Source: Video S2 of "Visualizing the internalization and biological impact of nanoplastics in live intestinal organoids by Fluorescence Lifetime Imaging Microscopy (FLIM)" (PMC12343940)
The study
The authors grow small intestinal organoids from adult stem cells (pig and mouse), expose them to model nanoplastic particles doped with a deep-red dye, and use live fluorescence microscopy to study how the particles interact with the epithelium and affect it.

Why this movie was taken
It follows one particle type, NP D (dye-doped PS-MA, a negatively charged polystyrene-based polymer), together with a lysosome dye in a live organoid. Magenta is NP D; cyan is LysoSensor Green, which labels lysosomes. It is a single-panel confocal intensity time-lapse (not a lifetime map), about 76 x 76 µm, 0.073 µm per pixel, one frame about every 2.6 s for about 1.5 min; clock at top right, scale bar 10 µm. The species is not stated for this movie but is probably pig (jejunum). The organoid's polarity (apical-out or basal-out) and the particle dose and exposure time are not given for this movie; the paper's standard loading is 10 µg/mL for 18-24 h.

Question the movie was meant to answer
Where are the NP D particles relative to the LysoSensor-labelled compartments, and how do the two signals behave over time?

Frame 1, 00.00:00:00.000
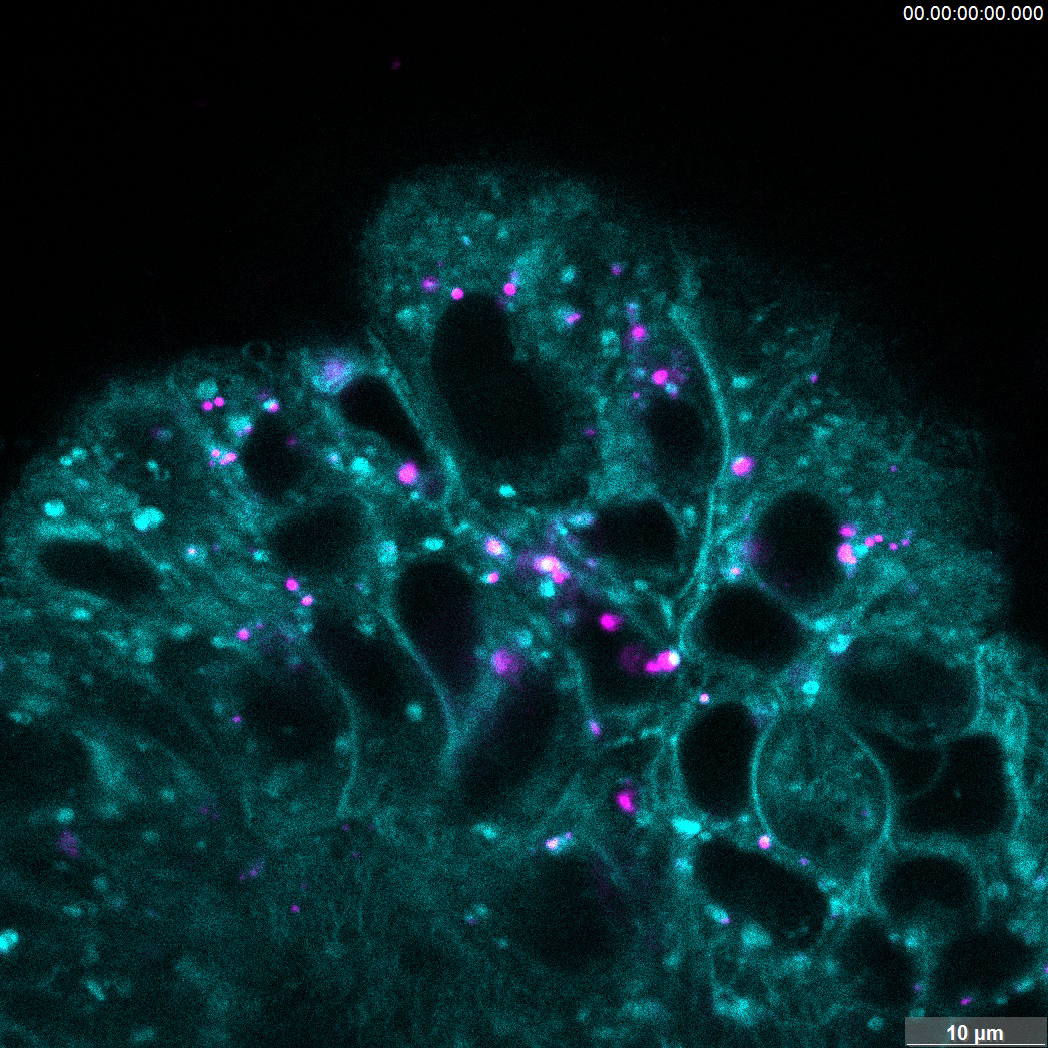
This is the living wall of a small intestinal organoid, where stem-cell-derived epithelial cells sit side by side, joined at their lateral membranes. Such cells normally take up material in endocytic vesicles, which motors carry along the cytoskeleton and which can mature into acidic, degradative lysosomes. Polystyrene-based particles should resist the enzymes there, so the movie asks whether NP D reaches these compartments and whether the two signals travel together.

The cells have already taken up or bound NP D. Its puncta, roughly 0.5-1.5 µm across, are probably particle clusters or loaded vesicles rather than single nanoparticles. Many lie in the cytoplasm, often beside the large dark ovals, which are most likely dye-excluding nuclei, though some could be vacuoles. Almost none are free outside the tissue.

LysoSensor accumulates in bright acidic puncta, while its weaker cytoplasmic and membrane staining outlines the cells and is not lysosomal. Overlap is partial: a few NP D clusters near the centre coincide with LysoSensor, others touch acidic vesicles, and many show little LysoSensor. The latter may sit in less acidic endosomes or at cell surfaces, or the dye may label them poorly. A single optical section cannot prove shared compartments; joint movement would be stronger evidence.

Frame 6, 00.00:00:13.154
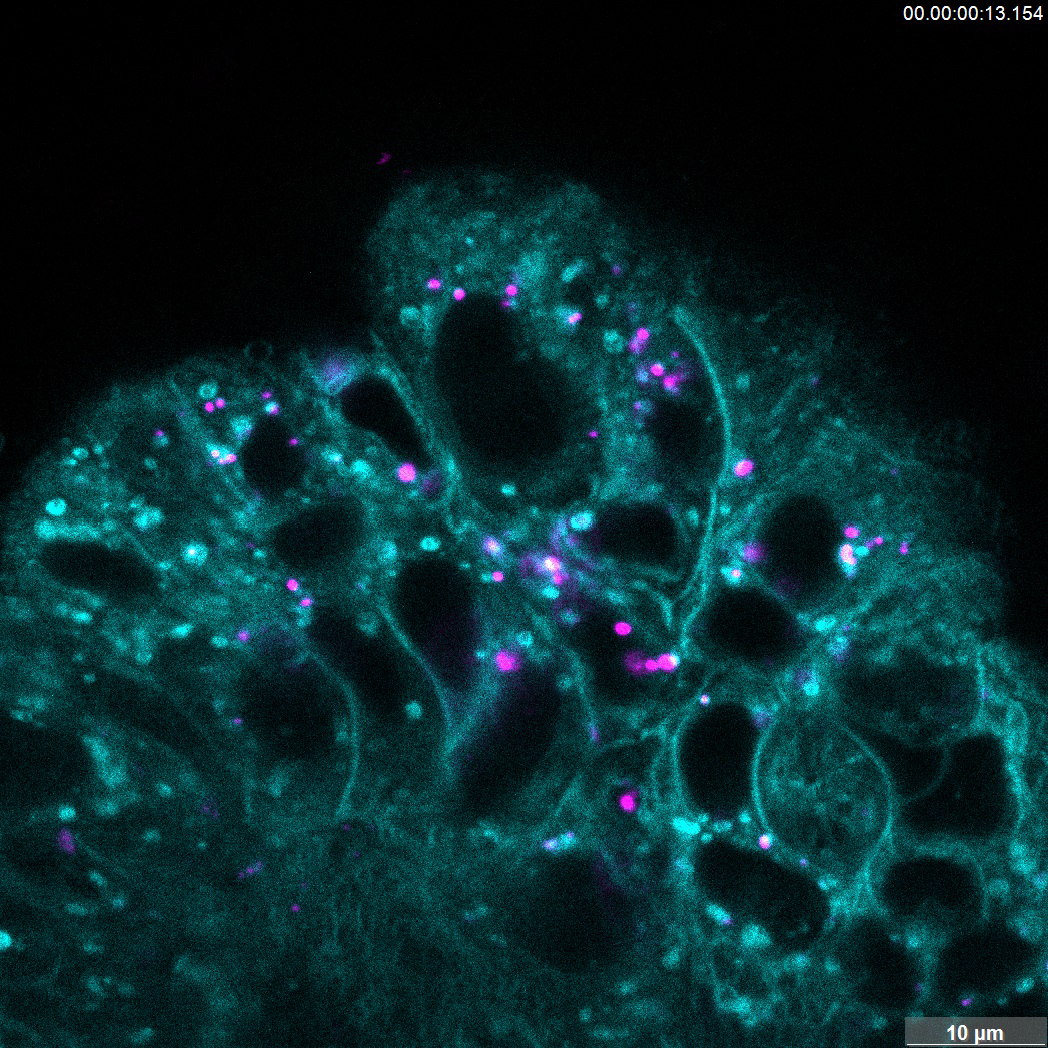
The cells rearrange their NP D cargo while the epithelium itself stays within 0.1 µm sideways, so these movements belong to vesicles or particle clusters, not to the tissue. The clearest is a compact NP D cluster in one of the dark ovals below the central group: it shifts about 1.3 µm within 8-10 s, then slips back about 0.3 µm. Its fastest step, about 0.25 µm/s, is below the median of about 0.6 µm/s for motor-driven lysosome runs in a cell line (PMC3908945), and the return step fits brief, tethered motion. In the upper cell an NP D punctum likewise moves about 0.8 µm toward the free surface and partly back, while a second one sharpens beside it.

Such mobile cargo could mean this oval is a vacuole or fluid space rather than a nucleus, but cargo lying just above or below a nucleus would look the same. The blurred end of the NP D chain beside it also sharpens, while several other dark ovals shrink slightly, so the section is probably creeping in depth.

In the central group most overlapping clusters keep both signals and barely move. One small NP D punctum, however, separates from its acidic neighbour by about 8 s, from 0.5 to 0.9 µm, so contact with an acidic compartment can loosen within seconds. Outside, occasional NP D specks change position between frames, as expected for freely diffusing particles.

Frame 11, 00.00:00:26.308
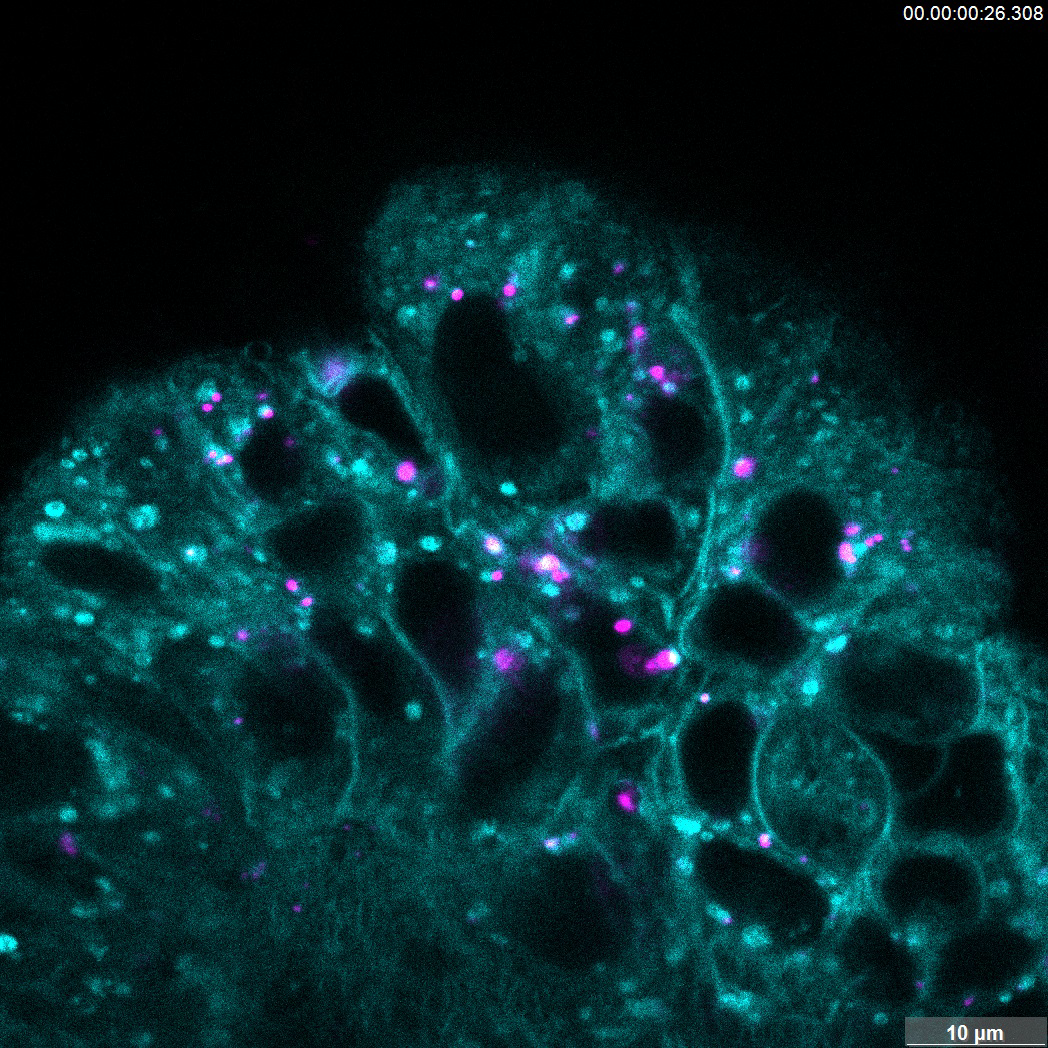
The cells keep their NP D cargo nearly in place, with no long directed runs. In the oval below the central group the compact cluster now stays within about 0.1 µm, which favours confinement over sustained motor transport. The two NP D clusters nearest the LysoSensor-bright spot remain touching but distinct, and the third, blurred one fades from about 18 s, probably by leaving the section. The chain therefore shows no fusion.

In the neighbouring upper cell, an acidic vesicle becomes clearer as the NP D punctum lying against it weakens. An acidic spot was already there at the start, so this looks more like uncovering than a new arrival, though docking cannot be ruled out. In the central group the small NP D punctum stays 0.7-1.0 µm from its acidic neighbour, so the contact lost earlier has not yet been restored. The other central overlaps persist without travelling, so shared transport remains unproven.

The large dark compartment of the uppermost cell shrinks by nearly a tenth as cytoplasm deepens a shallow notch already present on one side. The large oval of the outer cell grows over the same seconds. Opposite changes in separate cells fit a small change in depth better than a soft vacuole being indented, so both compartments can still be nuclei.

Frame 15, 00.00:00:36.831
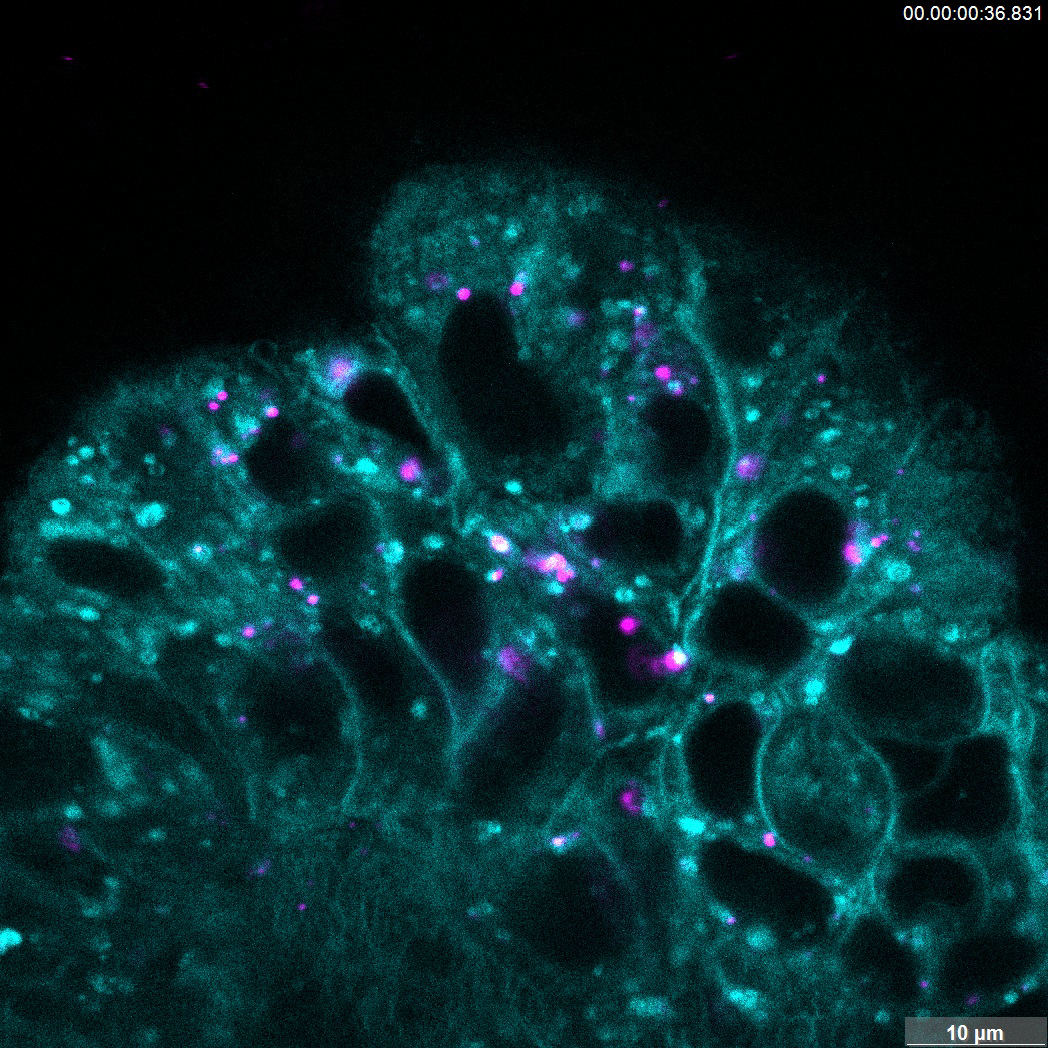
The cells bring NP D back against acidic compartments in the central group, through a short local movement. There the small NP D punctum that had separated earlier closes from about 0.8 to 0.4 µm in one 2.6 s step, gains LysoSensor signal and keeps it. This restores the contact seen at the start, so it fits reversible docking of a loaded endosome, with content mixing unproven. On the opposite flank another NP D punctum moves about 0.6 µm against an acidic vesicle, then backs away again within about 10 s.

In the dark oval below, the smaller NP D cluster of the chain fades and the main patch overlaps the LysoSensor-bright spot more, with peaks about 0.5 µm apart. The compact cluster above it moves only with the tissue, so it remains confined.

The wall drifts about 0.4 µm as a whole, and separate NP D puncta in different cells soften while several LysoSensor vesicles sharpen. The section is therefore reaching another depth, which explains that dimming better than particle loss and could make vesicles stacked at different depths appear to overlap. Outside, new specks keep appearing briefly, as freely diffusing particles would.

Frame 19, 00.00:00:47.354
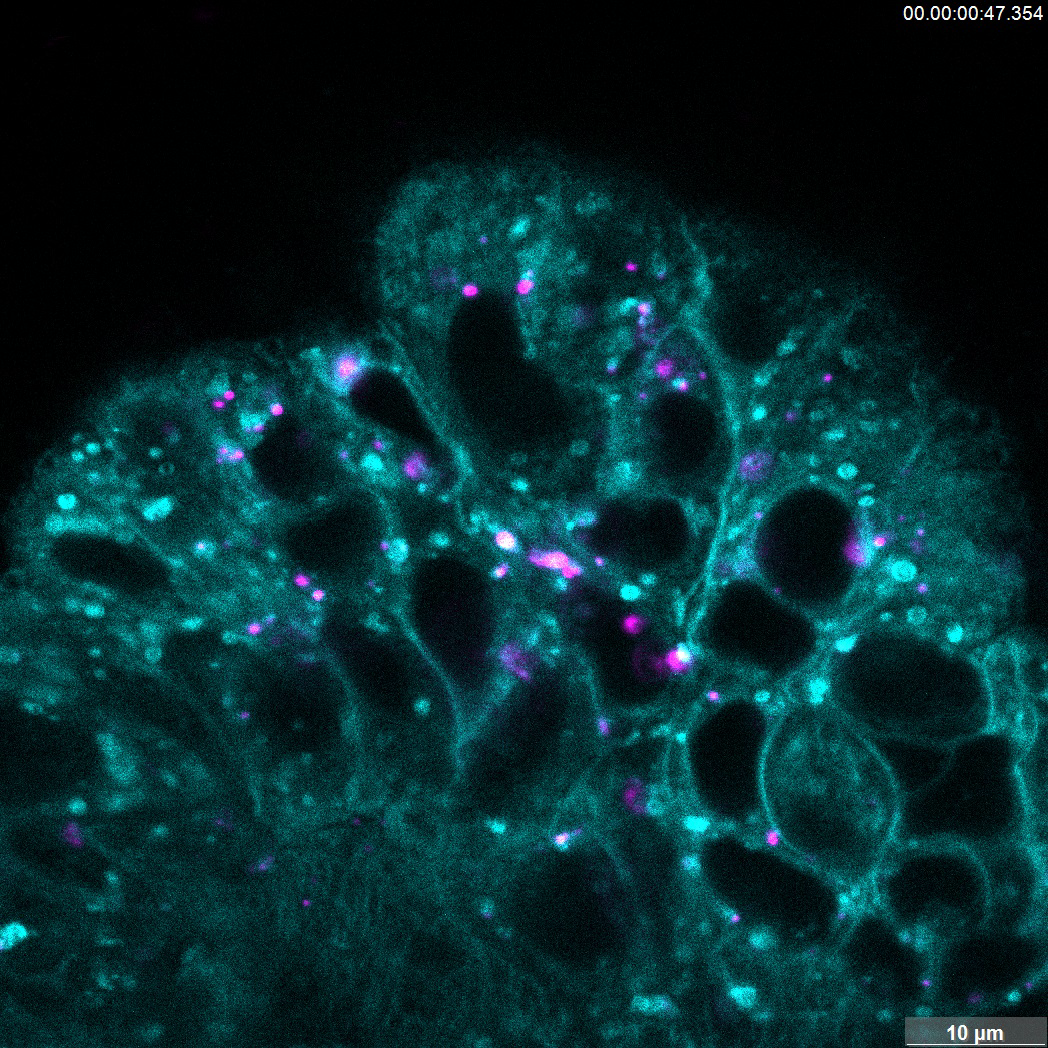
The changing depth of the section now shows which NP D and LysoSensor signals lie together and which are merely stacked. In the dark oval below the central group, the NP D patch softens as the LysoSensor-bright spot enlarges, and their peaks move from about 0.5 to 0.65 µm apart. Two signals that come into focus at different depths are better explained as touching or stacked vesicles than as one compartment mixing its contents. Fainter NP D beside them forms a partial ring, but NP D puncta in other cells spread into similar haloes over the same seconds, so this is defocus and not particles lining a vesicle.

In the central group, one NP D cluster widens into an elongated band as more of it enters the section. The share of its NP D area with strong LysoSensor falls from about a half to a third. The smaller cluster beside it stays double-positive, and neither makes a run. Near the free surface of the flank, an NP D body about 2 µm across brightens together with its LysoSensor signal, as a loaded acidic compartment entering focus would.

The wall creeps another 0.4 µm, while LysoSensor-ringed vesicles and a curved membrane sharpen. None of this is evidence of particle loss or new acidification.

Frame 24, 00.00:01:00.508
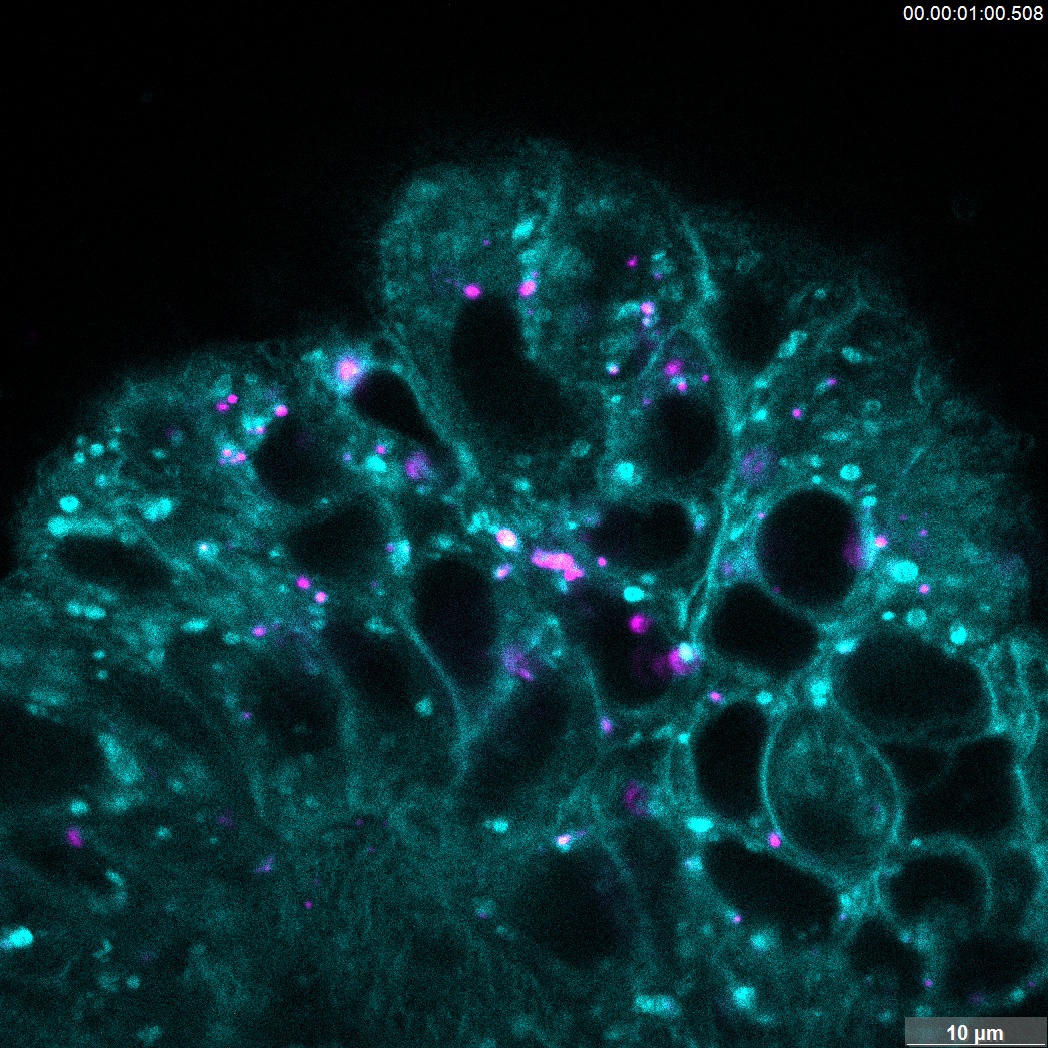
An apparent new contact forms in the upper cell beside the uppermost dark compartment, but it is probably a vesicle entering the section. There, a faint NP D punctum and LysoSensor brighten together until about 58 s, as one double-positive vesicle coming into focus would. Docking, or acidification of a loaded endosome, would need LysoSensor to rise while NP D stayed steady. Over the same seconds the lateral membranes sharpen, including one rising to the free surface beside the uppermost dark compartment. In the large outer cell, beyond the long curved membrane, another NP D punctum brightens almost in place and the NP D at the edge of its oval stays diffuse. The optical section is still shifting relative to the tissue.

In the oval below the central group, the compact cluster appears to creep about 0.25 µm, but it is losing focus unevenly, so it is still best read as confined. The NP D patch beside it dims into a halo while its LysoSensor-bright neighbour is at its clearest, which again places the two at different depths. The central band stays put but now shows little strong LysoSensor, because the acidic spot that overlapped it has faded. Its smaller double-positive neighbour keeps both signals, without shared transport.

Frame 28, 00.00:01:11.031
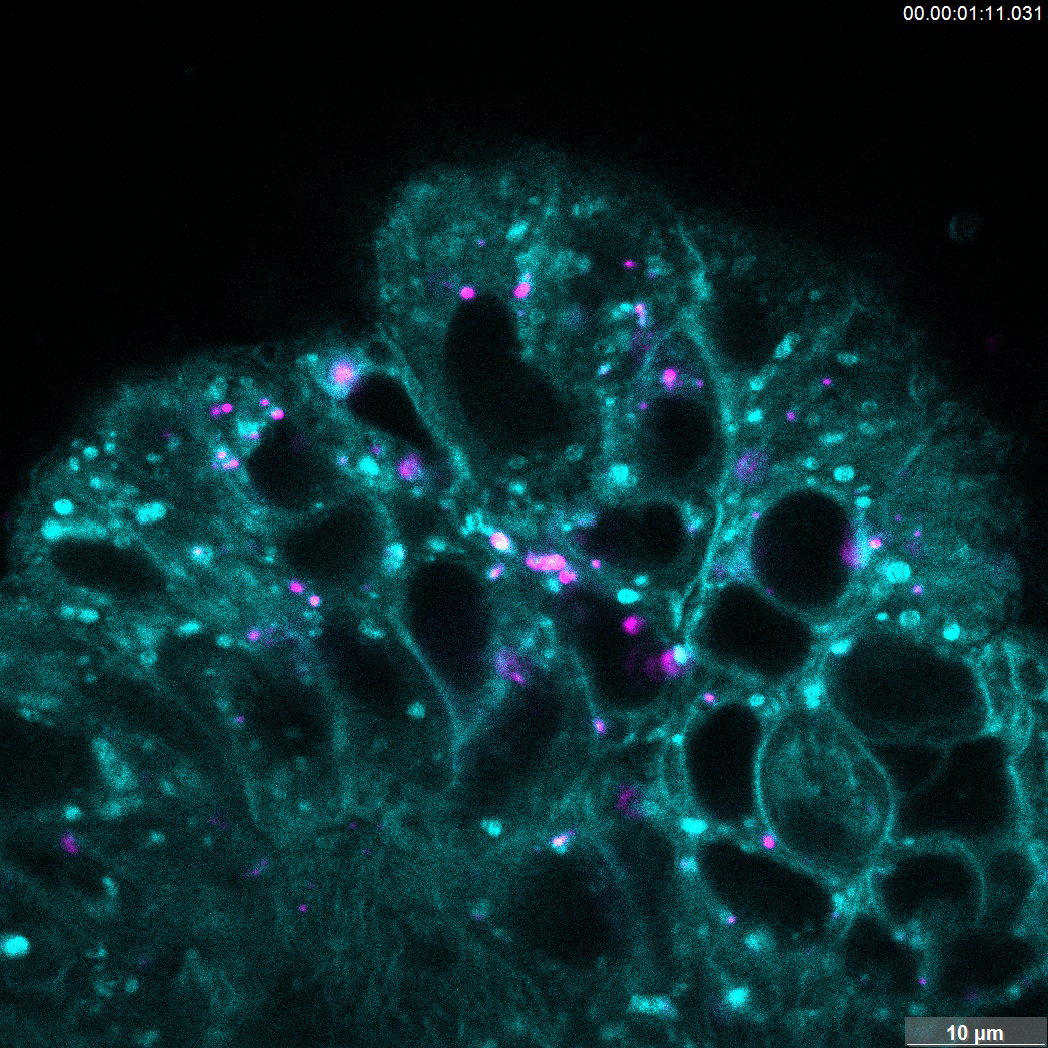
The cells bring two NP D-bearing compartments together above the oval of the wedge-shaped cell next to the upper one. The puncta, about 1.4 µm apart, close to 0.8 µm in one 2.6 s step and look like a single larger punctum from 66 to 71 s. They were still further apart when other puncta had similar focus at about 47-50 s, so depth alone does not explain the approach. It fits clustering of loaded endosomes, with fusion unproven.

In the central group, the NP D band and the small cluster at its end become easier to separate and remain adjacent, so their earlier joining was crowding rather than demonstrated fusion.

The double-positive punctum in the upper cell does not keep its mixed signal: it elongates and its NP D component weakens, leaving mostly LysoSensor. Vesicles sliding past each other, or through the section, explain this better than acidification or stable delivery.

In the oval below, the compact cluster and the NP D patch sharpen again for a few seconds, beside an acidic spot that still touches the patch. The wall reverses and moves back about 0.45 µm over the same interval, so part of the previous dimming was reversible focus change, and particles had not been lost.

